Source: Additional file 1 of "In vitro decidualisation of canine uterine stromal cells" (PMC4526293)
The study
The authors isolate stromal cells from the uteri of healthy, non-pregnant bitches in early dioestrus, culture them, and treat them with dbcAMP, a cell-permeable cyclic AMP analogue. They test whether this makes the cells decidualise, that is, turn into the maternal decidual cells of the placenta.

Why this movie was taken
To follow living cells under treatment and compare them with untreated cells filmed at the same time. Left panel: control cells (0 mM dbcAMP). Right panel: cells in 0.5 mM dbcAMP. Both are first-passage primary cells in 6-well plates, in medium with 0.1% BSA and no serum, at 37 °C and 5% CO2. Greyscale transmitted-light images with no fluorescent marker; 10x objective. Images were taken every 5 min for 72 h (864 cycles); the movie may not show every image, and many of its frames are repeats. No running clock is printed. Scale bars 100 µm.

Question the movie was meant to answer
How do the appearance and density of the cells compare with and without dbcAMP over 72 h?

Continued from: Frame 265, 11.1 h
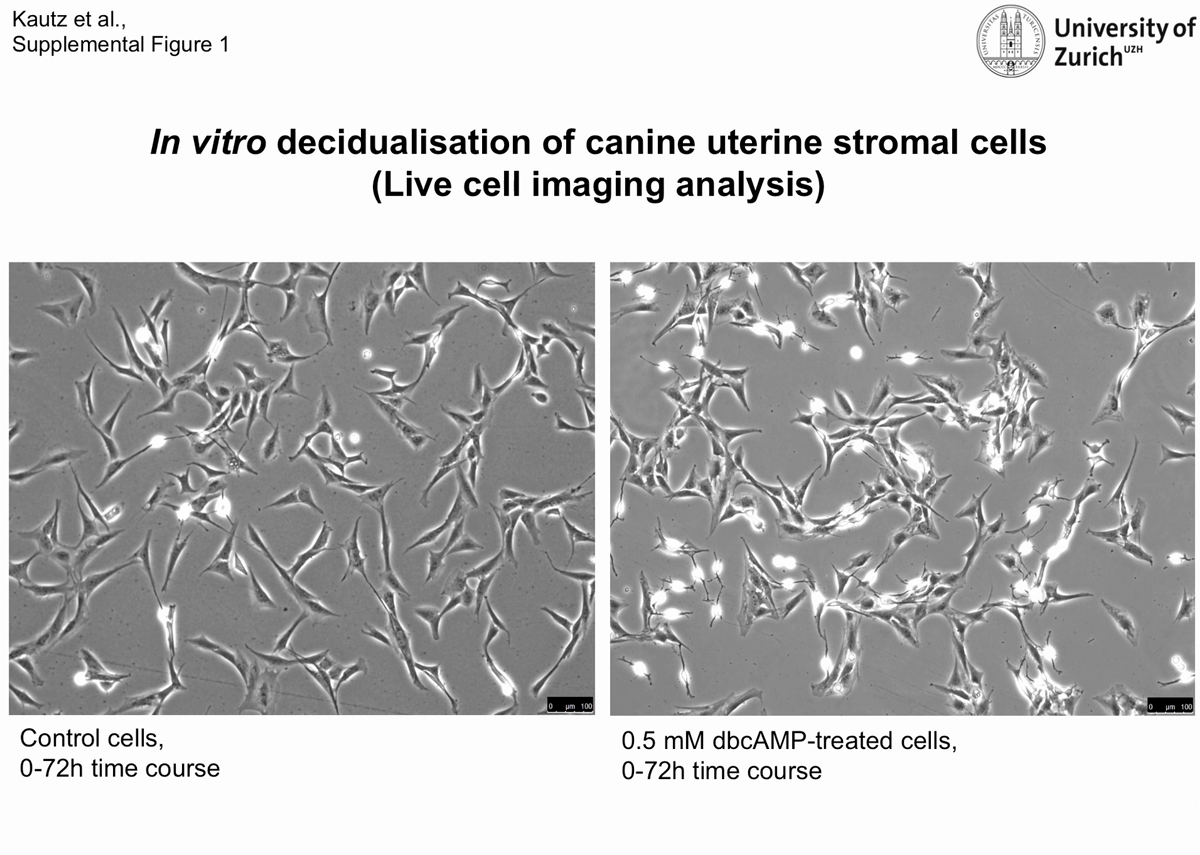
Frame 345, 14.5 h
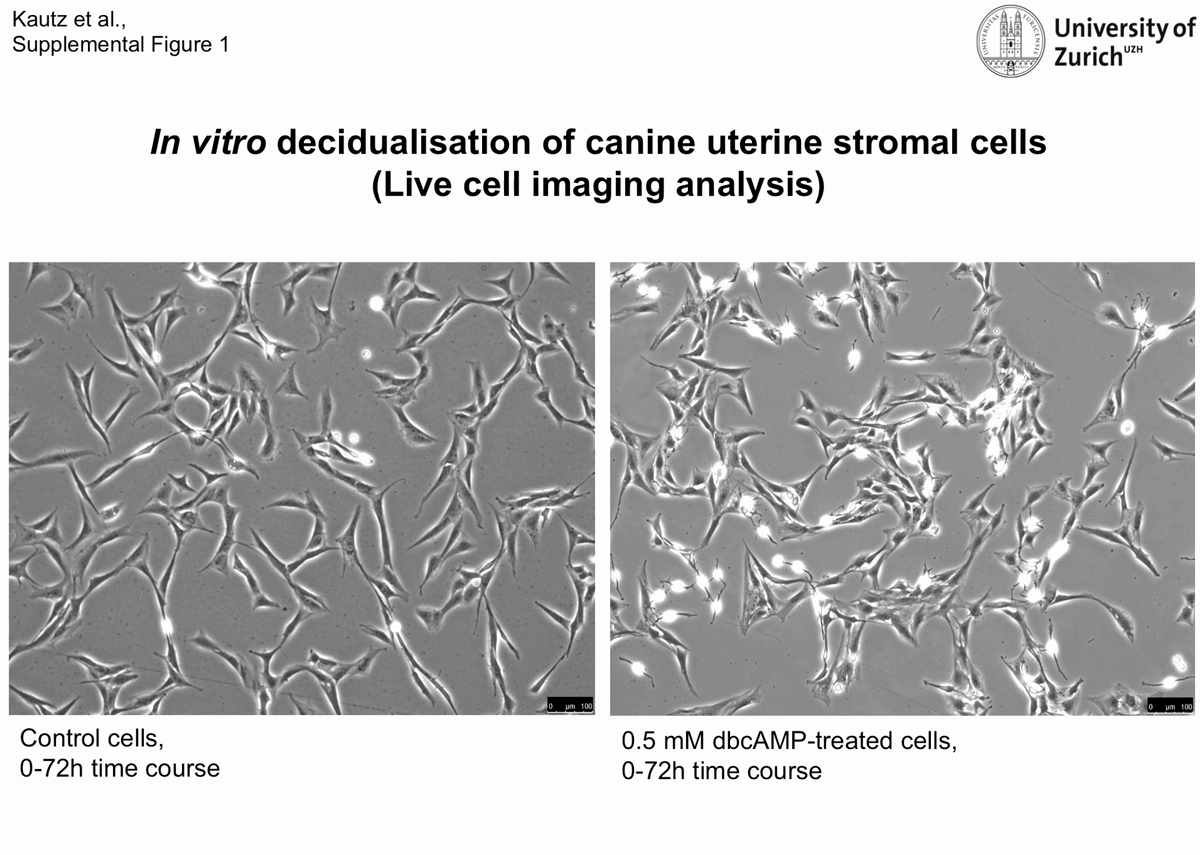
Most of the dbcAMP-treated ring is now flat, and its cells lie as elongated spindles along one another, so the fibroblast form has largely returned there. The isolated mound above the ring, previously resistant, sinks into a flat spindle, mostly after 13 h. Late recovery is therefore possible even without neighbours, favouring a cell-intrinsic timer such as breakdown of the cAMP signal. The smooth sphere nearby grows narrower and puts out short processes, so it is probably alive and attaching. Many lower-left mounds stay retracted.

Cycling continues under treatment. In the lower-left group, a cell swells into a large smooth sphere by 12.8 h and is replaced by slender bodies at 13.3 h, probably daughters. A few mitoses this late mean any G1 block is incomplete or not yet expressed.

In the control, bright rounded cells in the central-left cluster flatten by about 12.8 h, and others round elsewhere, consistent with continued brief mitoses. Most control cells are flat at 14.5 h. Neither population yet shows a decidual shape.

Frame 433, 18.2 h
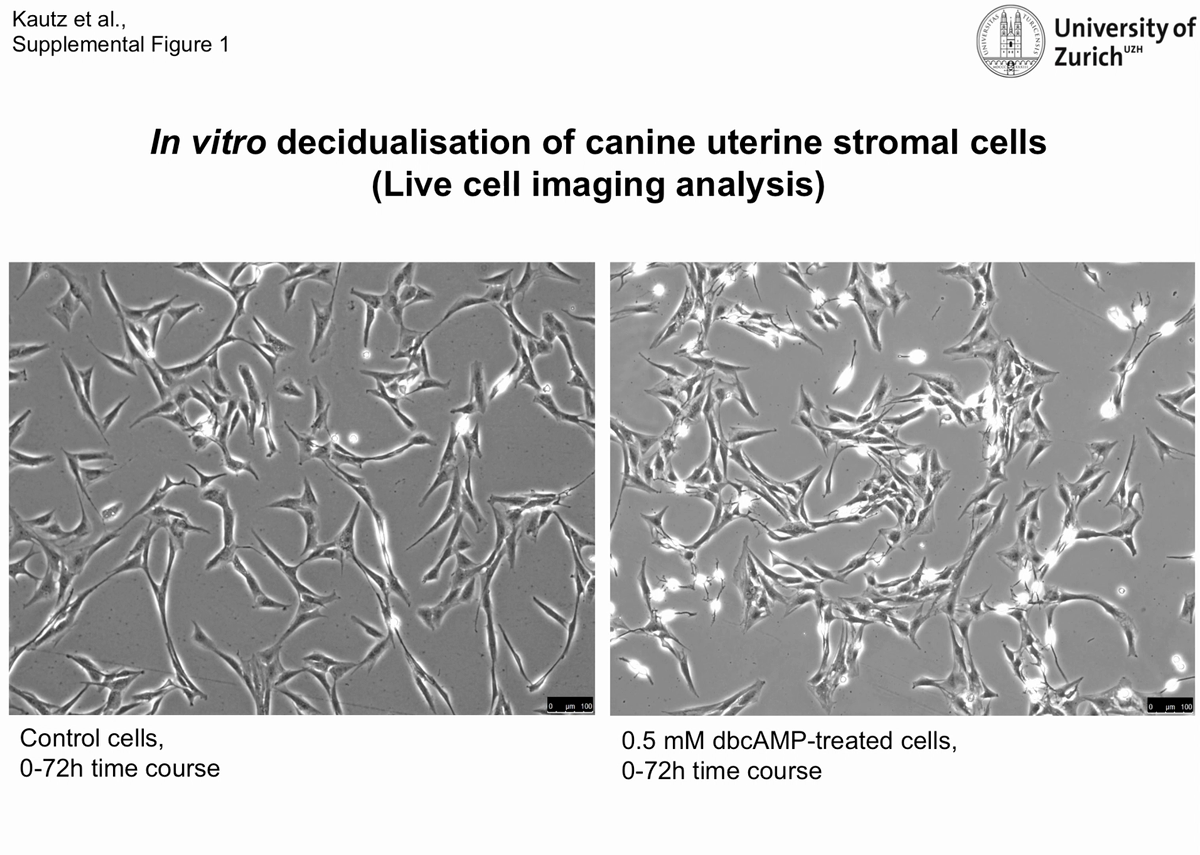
The dbcAMP-treated population is still recovering, now including cells retracted for many hours. The upper-right core loses much of its brightness as flat, crowded spindles emerge, and the smooth sphere at the lower left of the ring, bright until about 17.5 h, gives way to flat cells by 18.2 h. Many lower-left mounds remain drawn up, so sensitivity or cAMP clearance probably still varies between cells.

Recovered cells also divide. At the lower right, a flat cell at the end of a long process rounds by 14.6 h, and two bodies spread from its site between 15.1 and 15.5 h, good evidence for completed cytokinesis. A triangular cell at the right is round from about 16.1 h and spreading again by 17.0 h, and a flat cell in the far upper-right group is a sphere at 17.5 h and two-lobed at 18.2 h, also suggesting mitosis. The isolated spindle above the ring rounds abruptly at 18.2 h, leaving one thin retraction fibre; mitotic entry and renewed retraction both remain possible.

Control cells keep rounding briefly and flattening, including one near the bottom that is bright at 16.9 h and spread by 17.5 h. Neither population looks decidual.

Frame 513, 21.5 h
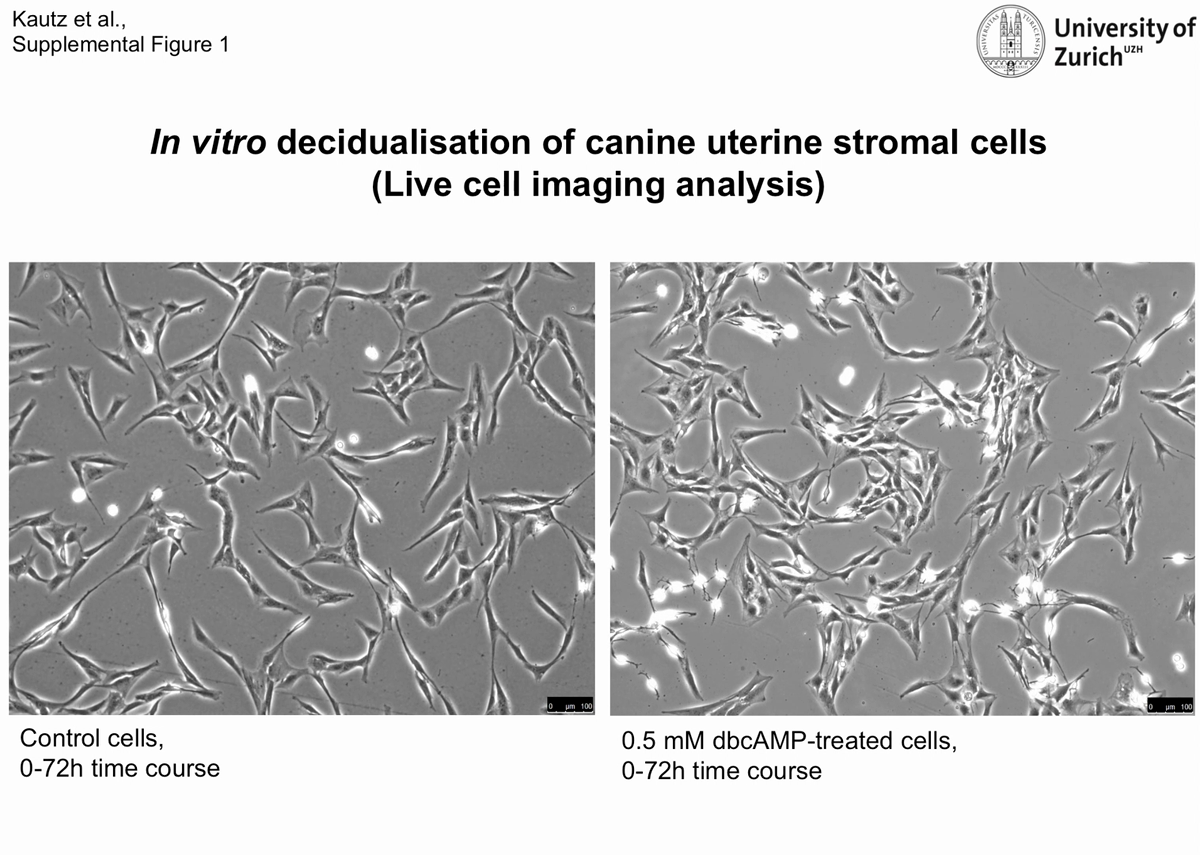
The dbcAMP-treated population keeps recovering, and some of its cells still divide almost a day into treatment. The isolated spindle above the ring answers its own question: the sphere it formed becomes two-lobed by 18.5 h and stretches into a flat, elongated pair by 19.6 h, so it was in mitosis. This cell had been a retracted mound until about 13 h, which shows that a cAMP collapse does not prevent later division. The elongated mound beside it, a smooth sphere for its first hours, first flattens into a slender cell, then rounds by 21.0 h and is two-lobed by 21.3 to 21.5 h, so it is probably dividing too, having regained the contractility this needs.

In the far upper-right group, the two-lobed sphere and most of its bright neighbours give way to flat spindle and triangular cells. The mounds at the lower left and lower right barely change; their persistent processes suggest lasting cAMP sensitivity rather than detachment.

Control cells divide in a brief burst. At the left edge, several spheres appear by 19.3 h, become irregular and are mostly flat by 21.5 h; near the lower centre, another rounds at 19.3 h and spreads soon after 19.9 h. By contrast, a ragged oval cell becomes a sphere that persists for over two hours, so it may be dying or arrested in mitosis. Recovered treated cells remain fibroblast-like, without a clear decidual shape.

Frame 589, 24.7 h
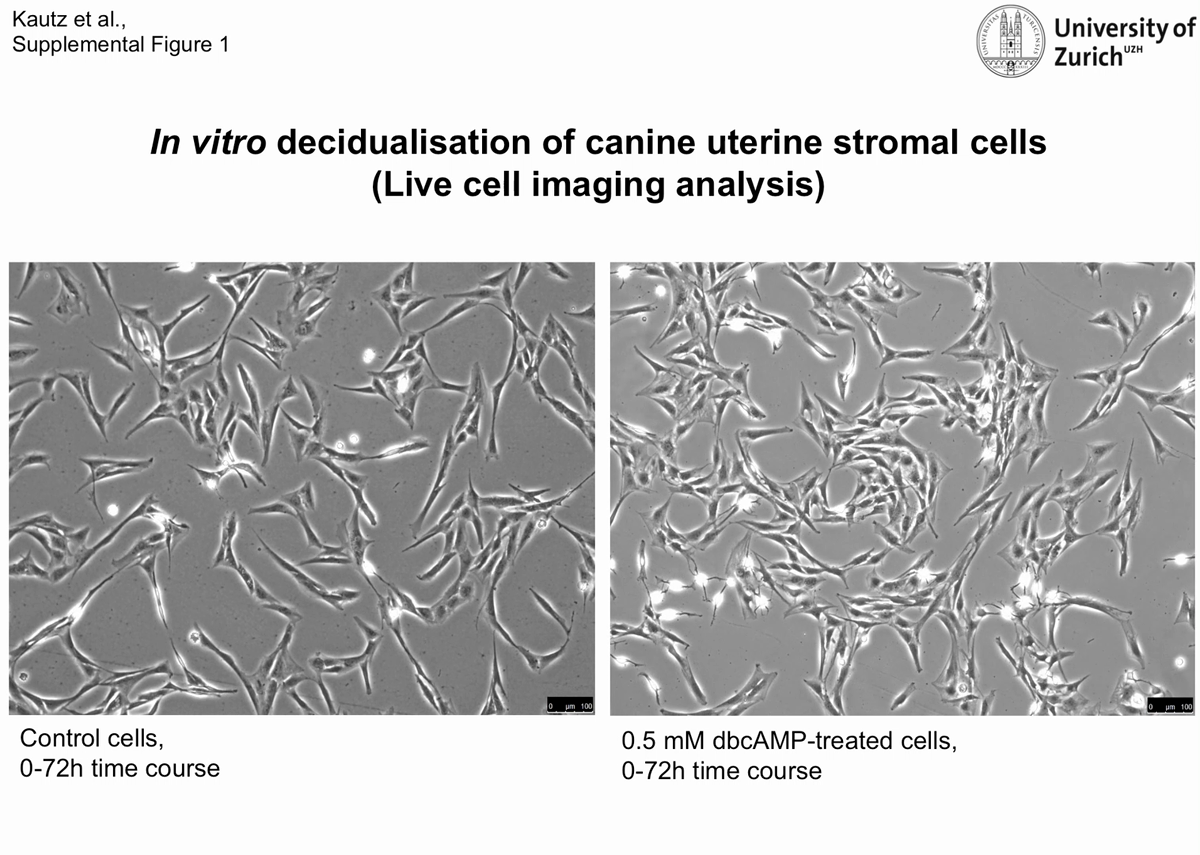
The dbcAMP-treated population now shows mainly the recovered state, though some cells still retract. Above the central ring, the two-lobed cell becomes irregular by 22.1 h and gives way to slender, loosely spread bodies by 22.6 h, supporting the earlier reading of division. The ring and its lower rim continue to flatten into crowded, aligned spindles, consistent with restored adhesion and contractility.

In the lower-left group, however, previously flatter cells draw up into bright, spiky bodies and stay so, unlike brief mitotic rounding. Their neighbours remain retracted, so local cells may share high cAMP sensitivity or slow cAMP breakdown, or may be under stress. A sphere near the upper-right core shifts sideways between 23.1 and 23.7 h, then disappears, probably because it had detached.

Control cells still cycle: in the right-hand cluster, one is bright at 22.6 h, irregular by 23.1 h and largely spread by 23.7 h. After a day, neither population looks clearly decidual.

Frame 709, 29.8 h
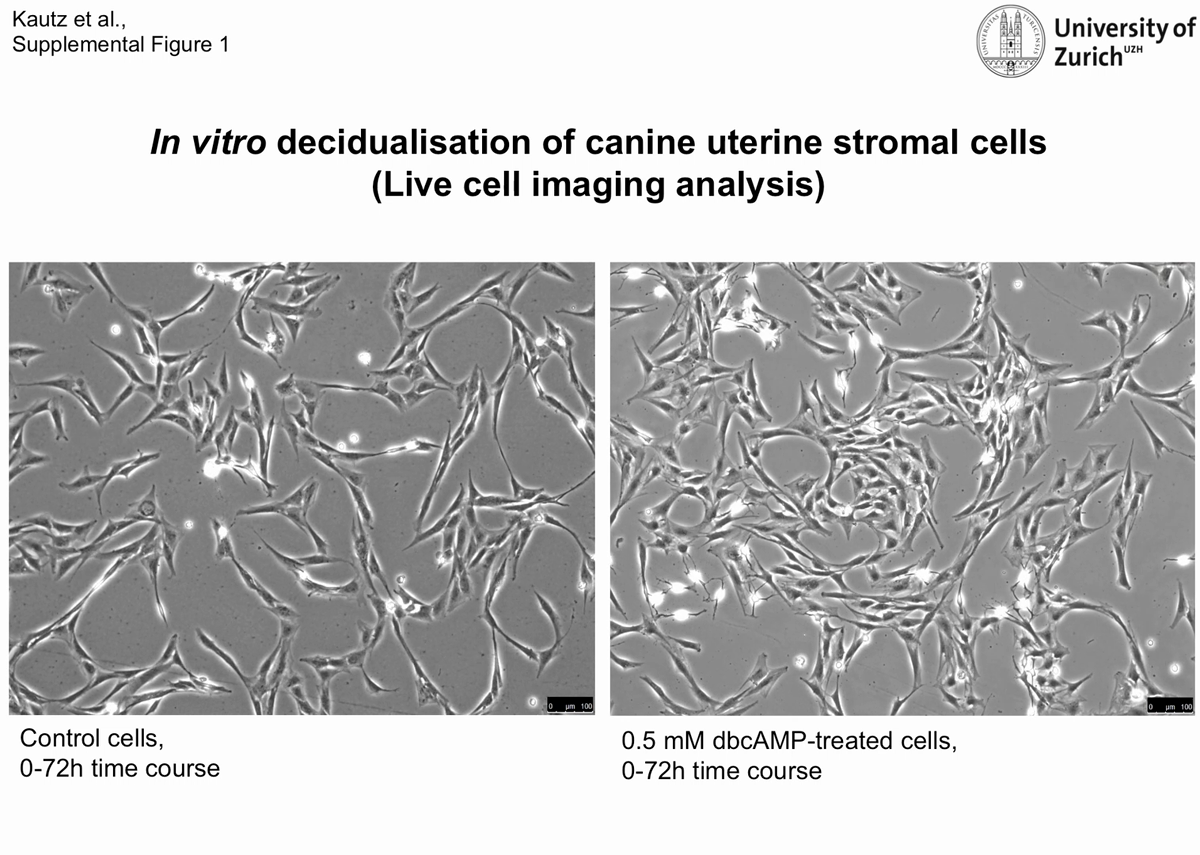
Some dbcAMP-treated cells are still recovering while others retract again, so the population is not moving steadily toward one shape. In the lower-right group about five bright mounds fall to three as flat cells emerge, which suggests that even day-long retraction can reverse, whereas the lower-left group keeps nearly all of its mounds on their thin processes. Meanwhile, upper-left cells stay drawn up or gather into bright, spiky bodies, and the upper-right core brightens again from about 27 h. Such lasting rounding is unlike mitosis and probably reflects local differences in cAMP signalling or stress. The bodies from the apparent division above the ring also remain narrow and bright, so daughters may respread poorly.

Control cells keep cycling, but less often: brief round-ups have fallen to roughly a quarter of their rate in the first 16 h, as might be expected without serum. Right of centre, a spindle becomes a sphere by 26.4 h and flat cells occupy its site by 27.3 h; at the lower-left edge, rounded bodies also flatten by then. A free sphere that held its place until 28.1 h then shifts abruptly, suggesting it is detached. Most cells in both fields remain fibroblast-like, without a clear decidual shape.

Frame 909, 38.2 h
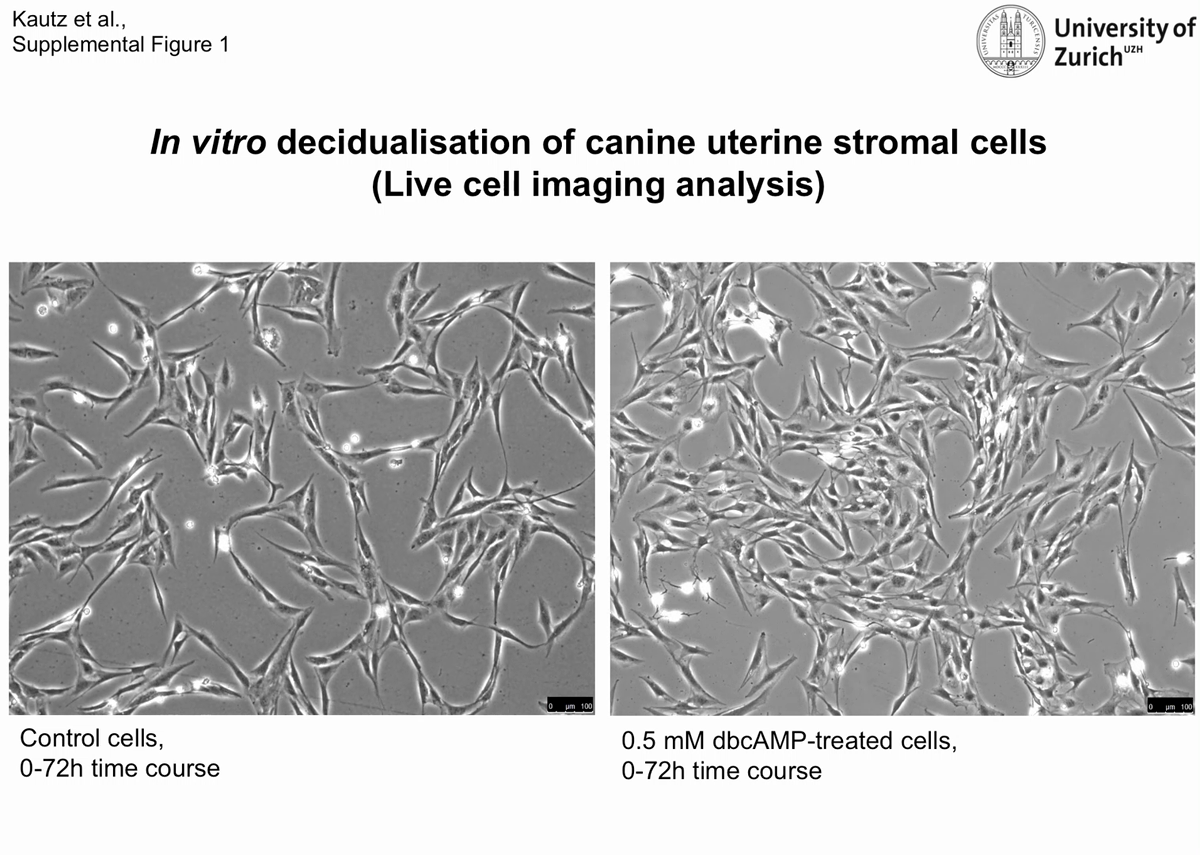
The dbcAMP-treated population now shows net spreading and crowding. Flat cells extend into the gaps within and to the left of the central ring, which nearly close by 38.2 h, while the control keeps wide bare areas. Cells cover about three-quarters of the treated field against three-fifths of the control, although the two had covered similar areas at 14 to 18 h. The denser start alone therefore does not explain the difference, but respreading of retracted cells, division and migration probably all contribute, so this is not proof of faster growth.

The two narrow bodies above the ring also flatten, the upper by about 35.4 h and the lower by 36.8 to 38.2 h, leaving thin branched cells. My suggestion that these probable daughters respread poorly should become "respread slowly". The upper-right core dims as spindles emerge, but the lower-left mounds stay retracted, and cells at the ring's upper rim draw up from 34 h, so sensitivity still varies.

At the lower right, some crowded treated cells look plump and polygonal. This could be an early decidual-like change, but crowding or another cell type could also explain it. In the control, the bright central-left group largely flattens and brief rounding has become rare, which suggests that division has nearly stopped there; most cells remain spindle-shaped.

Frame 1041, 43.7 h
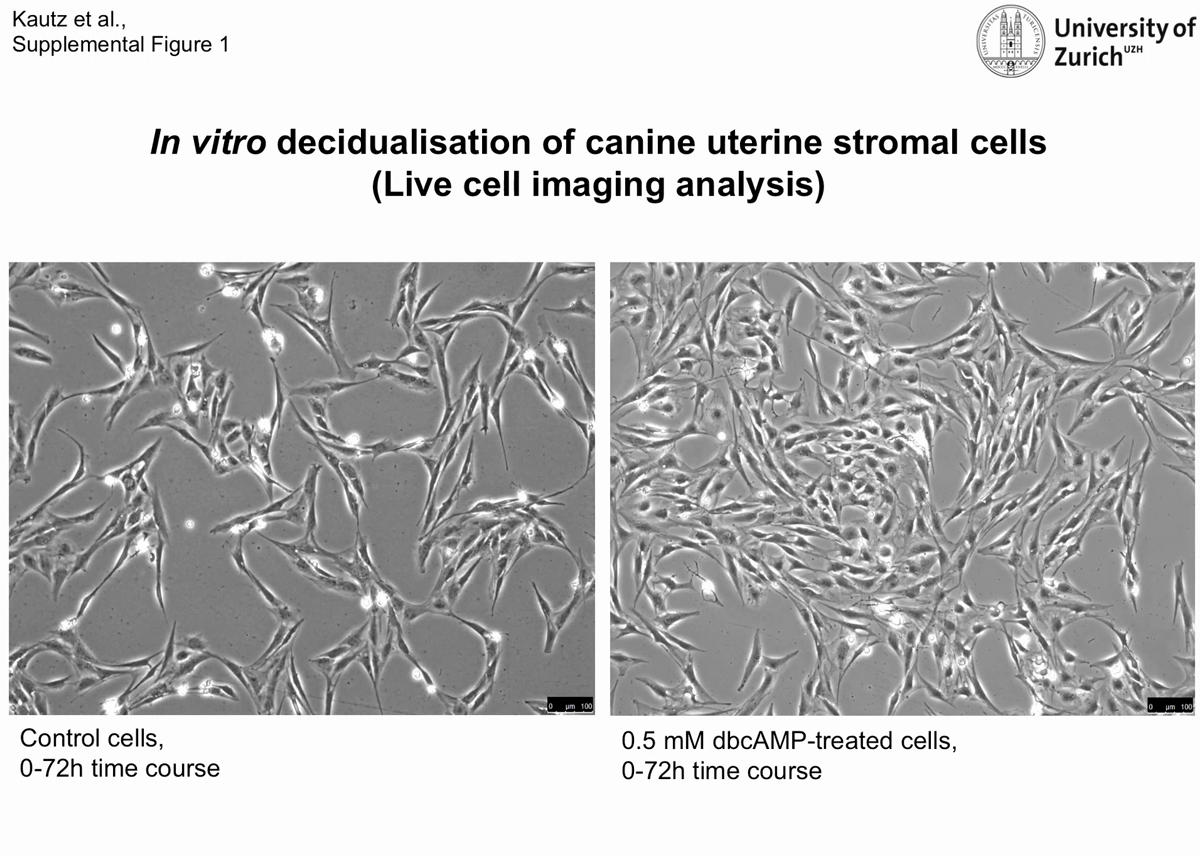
The dbcAMP-treated population keeps crowding, and its centre now looks different from its margins. Inside the ring, compact cells with short processes gather from about 40 h. By 43.7 h many are plump and polygonal with clear nuclei, while elongated spindles still stream around them. This resembles the rounder shape cAMP drives in decidualising stroma, but tight packing could also produce it, and shape alone cannot show decidual gene expression.

The cells drawn up at the ring's upper rim flatten by 40 to 41 h, so that retraction also reversed. Both populations then rearrange in one step, the control just after 43 h and the treated cells at 43.7 h, by as much as they otherwise do in several hours. Recording was probably interrupted again, so changes across that step cannot be timed. The lower-left mounds are still present just before it and all but one are gone just after; because much of that site is bare, some may have detached rather than spread.

Control cells remain mostly spindle-shaped with wide gaps. One near the centre is round at 38.2 h and replaced by flat cells by 41 h, probably after dividing.

